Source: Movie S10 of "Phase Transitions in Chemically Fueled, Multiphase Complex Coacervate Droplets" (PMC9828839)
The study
The authors make cell-free coacervate droplets from a short peptide and two polyanions, poly-U RNA (pU) and polystyrene sulfonate (pSS). A carbodiimide fuel temporarily activates the peptide so that it binds the polyanions; activated peptide then deactivates in water. They use the droplets as a model for membraneless organelles.

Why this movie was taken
It is probably part of the tests of how liquid each phase is. There are no cells. The likely sample is 15 mM peptide, 5 mM pU and 5 mM pSS at pH 5.3 with 50 mM fuel. Green is Cy3-A15 bound to pU; red is Cy5-pSS. Single confocal view, 39 frames about 2.6 s apart, printed clock 0.0 to 98.8 s (time since fuel addition is not given). Scale bar 2 µm.

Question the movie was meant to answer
When neighbouring droplets touch, how do the green and red phases each behave, and over what time?

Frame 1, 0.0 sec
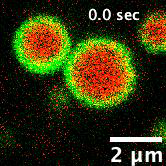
Activated peptide is holding two polyanions together in droplets that have demixed into a pSS-rich core and a pU-rich shell. In this chemistry, carbodiimide fuel converts the peptide's acidic groups to a short-lived anhydride. In a closely related peptide this raises the charge from +1 to +3 (PMC9400878), enough to condense with polyanions until water hydrolyses it back. The droplets therefore normally need continuing activation, although pU droplets of such a peptide can outlast the reaction cycle when fuel is high (PMC7560875). The core-shell order probably means that pSS binds activated peptide more tightly and that the pU phase, with lower interfacial tension against water, wets the core.

Here two droplets, about 2.2 and 2.7 µm across, meet at their shells. Cy3-A15, which reports pU, rims each one, and Cy5-pSS fills each centre. The two pU shells touch or nearly touch, while the pSS cores stay separated by shell material. The smaller droplet's shell is thicker on one side, so its core sits off-centre, as a core free to shift inside a fluid shell could. Signal overlap at the core edge may be optical blur rather than mixing. A faint patch beside the larger droplet is probably another droplet mostly outside the focal plane.

The test is whether the shells merge and round up, and whether the cores follow or lag. One frame cannot show either.

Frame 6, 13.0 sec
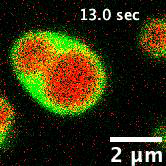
The pU shells have fused into one continuous envelope and the pSS cores have already joined, but only the shell has smoothed its neck, so the two phases relax at different rates. The droplets still had a narrow dark gap at 2.6 s, so the earlier contact was not yet fusion. By 5.2 s Cy3-A15 filled the neck, and the outer outline then smoothed to an egg shape. Surface tension against water probably drives pU into the neck, where it now forms two thick wedges, likely a section through a collar around the cores.

The pU film between the cores was still distinct at 5.2 s, but its excess signal fell by about 40% by 7.8 s and stays low, so the cores probably began to bridge about then, only seconds after the shells. By now the pSS neck is roughly 1 µm wide, although a film thinner than the optical blur could have hidden the exact start. Each core still keeps a rounded outline with a notch on both sides. The delay therefore lies mainly in how slowly the joined core changes shape. That fits a more viscous pSS phase, but low tension at the pSS-pU boundary or pU that must flow out of the way would also slow it.

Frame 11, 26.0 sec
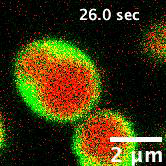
The joined pSS core is coalescing as a slow liquid: its neck has widened steadily and the notches have become shallow, leaving one pear-shaped core. This continued widening supports the earlier reading that the pU film had drained. Tension at the pSS-pU boundary probably pulls the core toward a sphere, slowed by the core's viscosity and by pU that must flow out of its way. The pU filled the neck within seconds, yet pSS remains unrelaxed almost 20 s after bridging probably began.

The whole droplet has shortened along its fusion axis, but it stays oval, probably because the thin shell cannot round up fully until the core does. Cy3-A15 still marks pU crescents flanking the old neck. The former small lobe looks different from the large one mainly because it carries about twice as much Cy3-A15 signal, while its Cy5-pSS is only slightly lower, as it was before fusion. The smaller lobe is probably draped above and below by pU that the confocal section partly collects, although pU mixed into that lobe cannot be excluded.

A third core-shell droplet has drifted into focus and touches or nearly touches the large-core end. Its pU shell is thin on that side, and no shared pU neck has formed, so this is an encounter, not yet fusion.

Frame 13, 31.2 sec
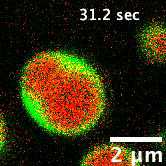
The merged droplet's pSS core is still relaxing slowly, while the third droplet has drawn away without fusing. A dark gap of about half a micrometre separated them by 28.6 s and remains now, confirming that the contact was only an encounter. A water film probably never drained before Brownian motion or flow parted them, or they passed at slightly different depths. The first pair also showed a gap before fusing, so apparent contact alone does not commit droplets to merge.

Inside the merged droplet, the remaining notches have shallowed further and the pear-shaped core is becoming an oval. The excess Cy3-A15 signal over the former small lobe has begun to fall, probably because that lobe is thickening as pSS redistributes and pushes pU aside. A shift in focal depth could do the same. Cy5-pSS was nearly as strong there from the start, so it gives no measure of mixing between the two cores. The pU crescents still flank the old neck, somewhat thinner on one side, probably because the widening core is pushing pU along the shell. The outer outline has shortened only slightly and is less elongated than the core it covers.

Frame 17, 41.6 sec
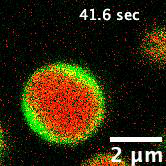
The outer surface is now almost circular, while the pSS core inside is still oval, more than 30 s after the cores probably first bridged. The notches at the old neck have gone, leaving a blunt core about 1.2 times as long as it is wide with flattened flanks; the outline is within a few per cent of round. The outer surface therefore rounds slightly ahead of the core, although both have been shortening over tens of seconds. This fits a slow core limiting the whole droplet until fluid pU makes up the difference between the two shapes.

The pU crescents have thinned but stay beside the old neck, probably because pU fills the space between the still oval core and the rounder outer surface. Their fixed position argues against the droplet simply turning end-on. Cy5-pSS is even across both former lobes, but one dye that labelled both cores alike cannot show how far their molecules have mixed. The diameter, about 3.2 µm, matches the combined volume of the two original droplets within measurement error, so this section shows no sign of marked net growth or dissolution during fusion.

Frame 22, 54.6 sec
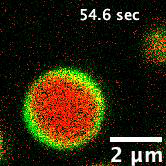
The pSS core has now rounded almost fully, more than 45 s after the cores probably first bridged, and the merged droplet is back to a single core inside a continuous shell. The core is within about 10% of round, and Cy3-A15 has become more even around the rim: the pU crescents beside the old neck have thinned and the shell over the former ends has thickened slightly. Probably the core, shortening along the fusion axis, left room at its ends, and fluid pU flowed there from the flanks. A turn or focal shift could also even out the shell, but the change was gradual and the outer diameter stayed near 3.2 µm, which argues against a large shift.

Both phases therefore behave as liquids, pU filling the neck within seconds and pSS relaxing over tens of seconds, with its elongation falling to about a third every 30 s. Droplets of pSS alone in closely related chemistry took from about 1.5 min to under 0.3 min to fuse, faster late in the cycle as they became less viscous (PMC9400878), so this pace is plausible for a pSS phase. The rate reflects viscosity relative to interfacial tension, so it cannot give viscosity alone. The two phases stay demixed, and the flanks remain about 1.7 times brighter in Cy3-A15 than the ends, which suggests relaxation is incomplete.

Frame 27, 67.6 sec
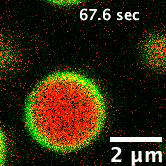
The merged droplet has nearly reached its resting shape: one round pSS core inside a continuous pU shell, with only small changes over 13 s. Once both boundaries are close to spherical, interfacial tension has almost nothing left to drive, so this approach to a plateau supports the earlier estimate of relaxation over tens of seconds.

Cy3-A15 is still about 1.6 times as strong on the two opposite flanks beside the old neck as at the former ends, a little less than before. Thickening on both sides fits a trace of ovalness in the core, now only about 5%, better than an off-centre core, which would thicken one side only. The phases stay demixed and the diameter is still close to 3.15 µm, so any net effect of peptide activation and deactivation on droplet size is too small to see over this interval.

Other droplets drift in at the edges of the view, some showing a pU rim, but dark solution still separates them from this one, so no new fusion has begun.

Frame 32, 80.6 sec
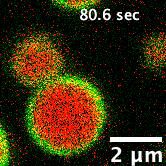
A second core-shell droplet is colliding repeatedly with the merged one, and no collision has clearly led to fusion. The newcomer, about 2 µm across, touched or nearly touched the merged droplet at 75.4 s. By 78.0 s dark solution separated two intact pU shells, so that contact was another encounter. Now the two meet again at a different point on the shell, with no dark gap. The newcomer has blurred and dimmed, so it probably sits partly above or below the focal plane, and the apparent join could be overlap in depth. No thick pU wedges fill the junction as they did in the first fusion, and the pSS cores remain apart. Brownian motion or flow probably brings the droplets together, while draining the water film between them limits merging.

The merged droplet stays round at about 3.1 µm, with no deformation toward the newcomer. Its Cy3-A15 flanks have continued to fade toward the level of the former ends, from about 1.6 to 1.4 times as bright, as expected if the last pU is still redistributing around a core that is now round. Even bleaching of the whole rim would not by itself lower that ratio, but display saturation makes it approximate.

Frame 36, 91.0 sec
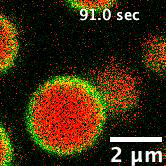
The colliding droplet has moved off without fusing, so its second contact was also only an encounter. At 83.2 s it still met the merged droplet with no dark gap, but by 85.8 s solution separated them, and the newcomer still had a rounded pSS core and a pU rim. The apparent contact spanned two frames, 2.6 s apart, while the first pair went from a gap to a pU-filled neck in about that time. Fluid shells alone therefore do not ensure fusion. The water film probably did not drain, or the droplets overlapped at different depths, as the newcomer's earlier blur suggests.

By 91.0 s another droplet has appeared against a different side of the merged one. Its weak, diffuse Cy5-pSS signal without a clear pU rim places it probably mostly out of focus, so overlap cannot be read as contact. The earlier collider is probably the droplet still visible a few micrometres away.

The merged droplet shows no lasting deformation and remains round, about 3.1 µm across and demixed. Its pU rim is dimmer than after fusion while its Cy5-pSS core is not, and the newcomer's rim is dim too, so the loss of Cy3-A15 signal is not peculiar to the merged droplet. Bleaching, or pU leaving as peptide deactivates, could cause it.

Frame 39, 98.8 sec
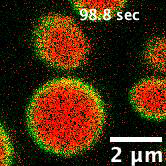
The merged droplet ends the movie as one round pSS core inside a continuous pU shell, about 3.1 µm across and still demixed, while its neighbours pass without fusing. The droplet that overlapped it at 91.0 s is probably the one that is clearly separated by 93.6 s and then sharpens to show its own pU rim, which supports overlap in depth rather than contact. The earlier collider is probably the droplet now approaching from another side, since a droplet of its size can be followed through the intervening frames, but a narrow dim gap still separates the shells. The neighbours' oval outlines may reflect motion during scanning, so they are not evidence of flow.

Smaller droplets shift by up to about 1.5 µm between frames, as expected for Brownian motion in water. The merged one moves only about 0.02 µm per frame, although free diffusion would move it about 1 µm, and its slow drift matches that of another stationary droplet. It is therefore almost certainly held by the glass, which also explains why its rim pattern keeps its orientation. The Cy3-A15 unevenness has kept falling, to about 1.3 times, so pU redistribution probably explains most of it; a small optical or surface contribution may remain. Most in-focus rims seen late are dimmer than those at the start.

Overall, pU joined within seconds and the pSS core took more than 45 s to round, although this rests on one fusion.

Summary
Fuel-activated peptide condenses two polyanions into droplets that demix into a pSS-rich core and a pU-rich shell, and interfacial tension then drives fusing droplets toward one sphere. Two droplets, about 2.2 and 2.7 µm across, lay side by side at 0.0 s and still had a gap between them at 2.6 s. By 5.2 s pU filled the neck. The pU film between the cores thinned sharply by 7.8 s, when pSS probably began to bridge, and by 13.0 s the cores were clearly joined. The joined core was pear-shaped at 26.0 s, a blunt oval at 41.6 s and nearly round at 54.6 s, while pU thinned beside the old neck and spread more evenly around the rim. The droplet then stayed round at 3.1 to 3.2 µm, close to the combined starting volume, so no marked net growth or dissolution was visible. Other droplets appeared to touch it near 26.0 s and between 75.4 and 83.2 s, but none fused. Fuel chemistry itself was not visible.

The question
The movie answers partly. Both phases fuse and relax as liquids, but at different rates: pU formed a continuous envelope between 2.6 and 5.2 s, whereas pSS, which probably bridged only seconds later, needed more than 45 s to round, with its elongation decaying over roughly 30 s. Core and shell stayed demixed throughout. The outer outline was almost circular by 41.6 s, when the core was still about 1.2 times longer than wide, so the outline rounds slightly ahead of the core as pU fills the difference. The slower core probably still sets the pace of the whole droplet. A more viscous pSS phase fits, and pSS-only droplets in related chemistry fuse in about 0.3 to 1.5 min (PMC9400878), but low tension at the pSS-pU boundary could also slow the core. Evidence comes from one fusion in one plane, so it gives no viscosity and no typical time.

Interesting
First, apparent contact often failed to produce fusion (26.0, 80.6 s). A persistent water film or surface charge could stabilise droplets against merging. The separations are certain, but true contact is not, because droplets may overlap in depth. Fast z-stacks, or optical tweezers pressing pairs together at varied salt, would test this.

Second, the pU rim lost roughly a third of its Cy3-A15 signal by 98.8 s, while the Cy5-pSS core stayed bright; in-focus droplets arriving late also had dim rims, so most droplets seem affected. In a related pU system, falling intensity marked RNA release as droplets collapsed (PMC7560875). Bleaching of the whole scanned volume is equally plausible, and display saturation limits both readings, that of Cy5-pSS most. Unexposed control droplets and a second RNA label would separate these.

Third, the merged droplet moved only about 0.02 µm per frame after 54.6 s, mostly a slow drift shared with another stationary droplet, while smaller neighbours moved up to 1.5 µm. It almost certainly adheres to the glass, which could alter relaxation. Side-view stacks and differently passivated glass would test it.

